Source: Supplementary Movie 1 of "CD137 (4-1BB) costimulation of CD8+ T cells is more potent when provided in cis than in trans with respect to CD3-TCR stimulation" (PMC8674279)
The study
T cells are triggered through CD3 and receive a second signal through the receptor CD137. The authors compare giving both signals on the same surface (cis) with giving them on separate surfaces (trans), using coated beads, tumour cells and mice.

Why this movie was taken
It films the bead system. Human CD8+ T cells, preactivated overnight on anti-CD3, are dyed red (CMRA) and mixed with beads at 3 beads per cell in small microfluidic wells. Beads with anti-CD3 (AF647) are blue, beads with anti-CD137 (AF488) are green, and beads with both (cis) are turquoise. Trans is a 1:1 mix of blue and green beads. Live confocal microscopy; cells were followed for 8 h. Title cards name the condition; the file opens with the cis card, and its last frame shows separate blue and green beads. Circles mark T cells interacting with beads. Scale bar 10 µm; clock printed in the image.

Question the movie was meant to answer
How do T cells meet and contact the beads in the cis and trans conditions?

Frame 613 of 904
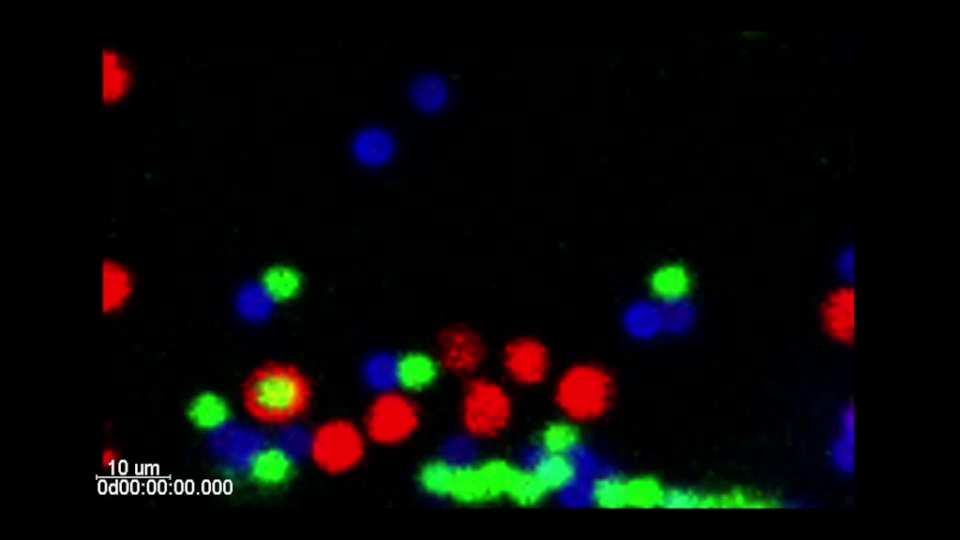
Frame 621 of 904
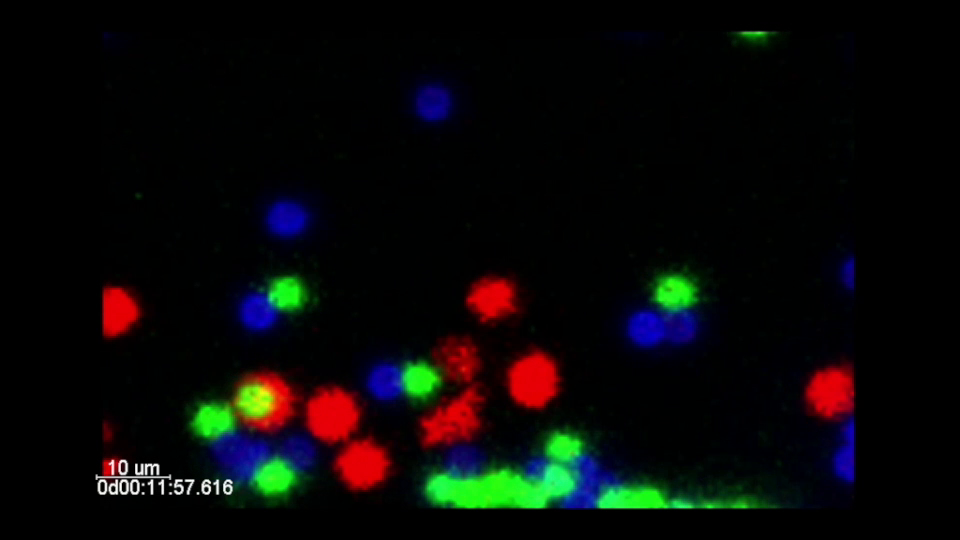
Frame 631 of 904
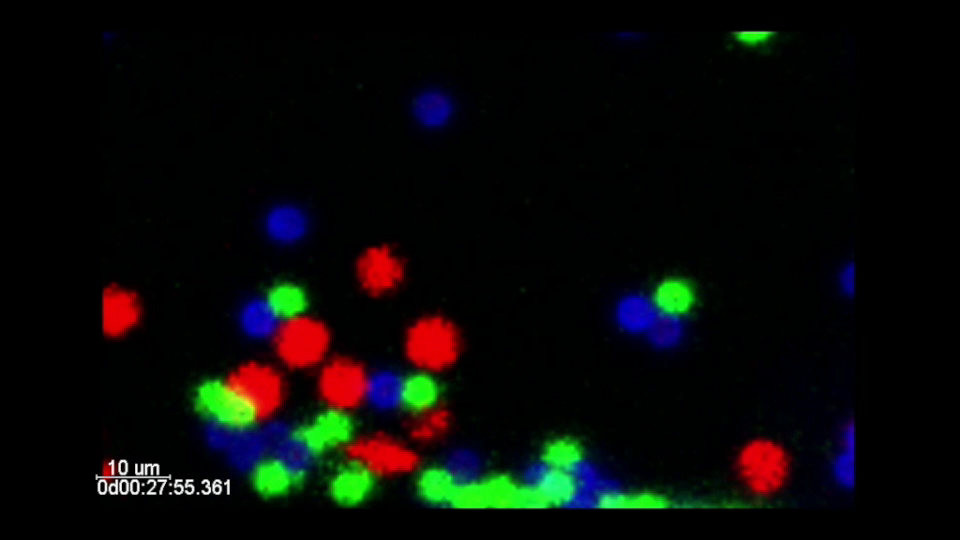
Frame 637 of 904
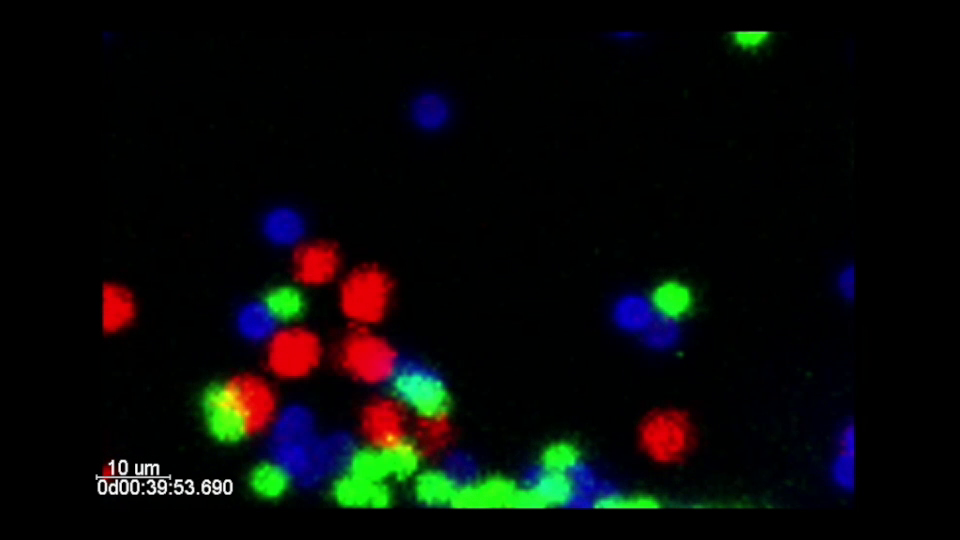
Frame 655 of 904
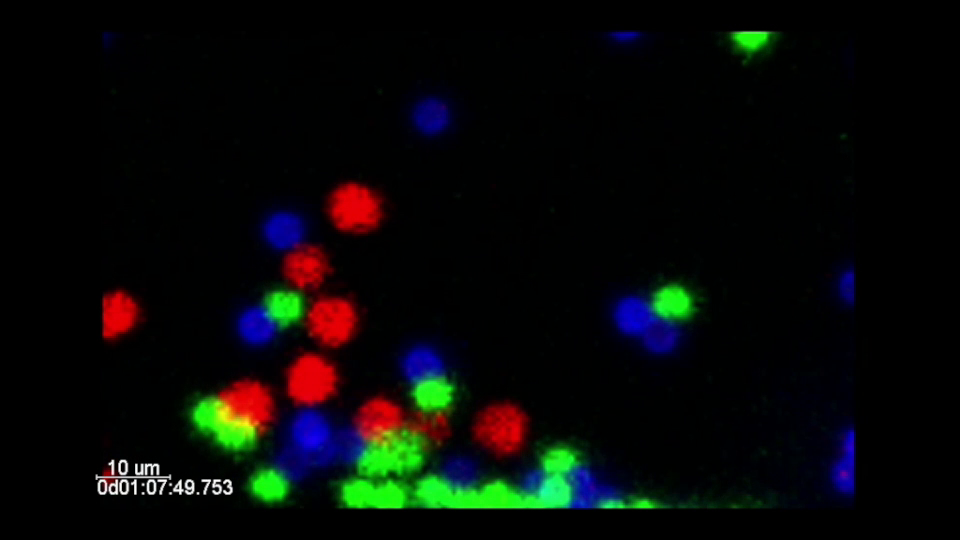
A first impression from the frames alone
The longest trans hold needs no visible anti-CD3 contact and is never circled. Frames: this cell overlaps an anti-CD137 bead at time zero and still does so at about 8 h, while cells touching anti-CD3 beads usually leave within an hour or so. The circles mark only cells judged to meet both bead types, so the most persistent contact falls outside the annotation. Established: CD137 is not usually considered an adhesion receptor, and preactivation induces it. Inference: bead-clustered CD137 could act as a mechanical anchor, or this cell may have unusually high CD137. Nonspecific sticking and hidden anti-CD3 contact below the plane remain possible.

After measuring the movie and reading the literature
One T cell keeps its anti-CD137 bead
In the separate-bead film, one nearly stationary T cell (1 of 33 track pieces) keeps at least one anti-CD137 bead on it for the full eight hours, but it also briefly comes up against anti-CD3 beads, the cause is untested, and the paper's figure and reviewers had already picked up the cell and the pattern.

What cannot be tested comes first: the film has no isotype beads, no CD137-null cells and no CD137 level per cell, so why this bead stays is unknown.

What is seen is one cell, 1 of 33 track fragments in a single trans well. At time zero a green anti-CD137 bead sits on it, and at 7:59 one still does. Red and green overlap at 121 of 121 distinct time points. A bead linked from time zero stays within 5 µm of the cell centre throughout, with 118 of 120 links unambiguous, although it may have changed places with a second green bead when the two merged. Its angle shifts round the cell while it stays close. When the cell position was moved to 48 other places, none gave full-length overlap with green beads, but some came to 99% and one matched blue beads fully. Attachment is therefore likely, not proven. The hold is the longest in the trans part, and no circle is centred on the cell.

Two parts of the observation fail. Anti-CD3 contact is not absent: a blue bead is within 60 px of the centre in 11 of 121 time points, and it abuts the cell at about 1:12 and 1:28. Nor are anti-CD3 contacts firmly short: with a 52 px cut-off the longest is 64 min, with 56 px 255 min. Without two static cells, mean runs for the two bead types are similar.

The likeliest cause is plain: preactivation induces CD137, the bead carries antibody against it, and a nearly static cell keeps what it binds. Nonspecific sticking remains open, as two other tracks were nearly static without a green bead. A load-bearing CD137 anchor cannot be judged from one cell. The cis part has one similar hold of about seven hours; Movie 2 shows no difference by a crude measure.

The source holds most of this. Supplementary Fig. 4a numbers this cell and shows it with its bead up to 8:03. Reviewer 2 remarked that contacts were transient with anti-CD3 beads and longer with anti-CD137 beads; the authors answered with Fig. 4c and similar durations, which as labelled goes against the reader's contrast. In 4b, 4c, 6b and 6c the bar colours are the reverse of the image panels. If the colours are right, the very large error bar in 4c belongs to anti-CD137 beads; that is inference for the authors to check. Long contacts are known for 4-1BB CAR T cells, where the CAR makes the bond. The finding is real, probably ordinary in cause, and largely anticipated.

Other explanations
1. Immobile cell plus loose or nonspecific sticking (about 28%). For: track 5 (cut by the image edge) and track 10 are also nearly static with no green contact, so arrest needs no bead; whole-field shifted bead maps give chance runs of 184-391 min (green) and up to 483 min (blue). Against: it kept only green beads, and the bead travels round the cell.
2. Hidden or early anti-CD3 contact primes or arrests the cell (about 8%). For: blue beads at its edge early and at 1:12-1:28; all cells had anti-CD3 beforehand. Against: no blue signal behind the cell.
3. Projection overlap with no contact (about 4%). Against: the bead follows and moves round the cell.
Selection (not exclusive): longest of 33 fragments in one crowded well. It can account for the class-wide impression, since the difference nearly vanishes without two tracks.

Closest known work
PMC8674279 (opened; source): same cell numbered in Supplementary Fig. 4a and same anti-CD137-versus-anti-CD3 contrast stated by reviewer 2. Left as new: only the per-frame measurement of this one hold, its brief anti-CD3 contacts, and the note that the bar colours are swapped. PMC11721525 (passages read): CAR T cells with a 4-1BB tail form lengthy contacts and resist detachment; there the CAR's antigen binder makes the bond. PMC4412128 (passages read): T-cell contacts in microwells; no CD137 beads. Searches for CD137 with adhesion, matrix binding or bead dwell time gave titles and openings only; none seen reports CD137-bead dwell times.

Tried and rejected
Class-wide longer dwell on anti-CD137 beads: raw means favour green (45 v 15 min at 52 px) but fall to 12-25 v 10-16 min without tracks 3 and 18, and shift with the cut-off; at 56 px 1 blue fragment also passes 120 min. Proximity time as proof of binding: shifted maps give long runs too. Edge-gap to blue is affected by segmentation merging and drawn circles, and its print ended before frame 897's values, so 121/121 comes from a check. Blue-touch counts in a check after frame 729 fall mostly on a neighbour or a drawn circle and were not used. The 479-min cis run at (230,256) was not inspected. Movie 2 measure is crude. Repeated frames were removed (121 distinct images about 4 min apart).

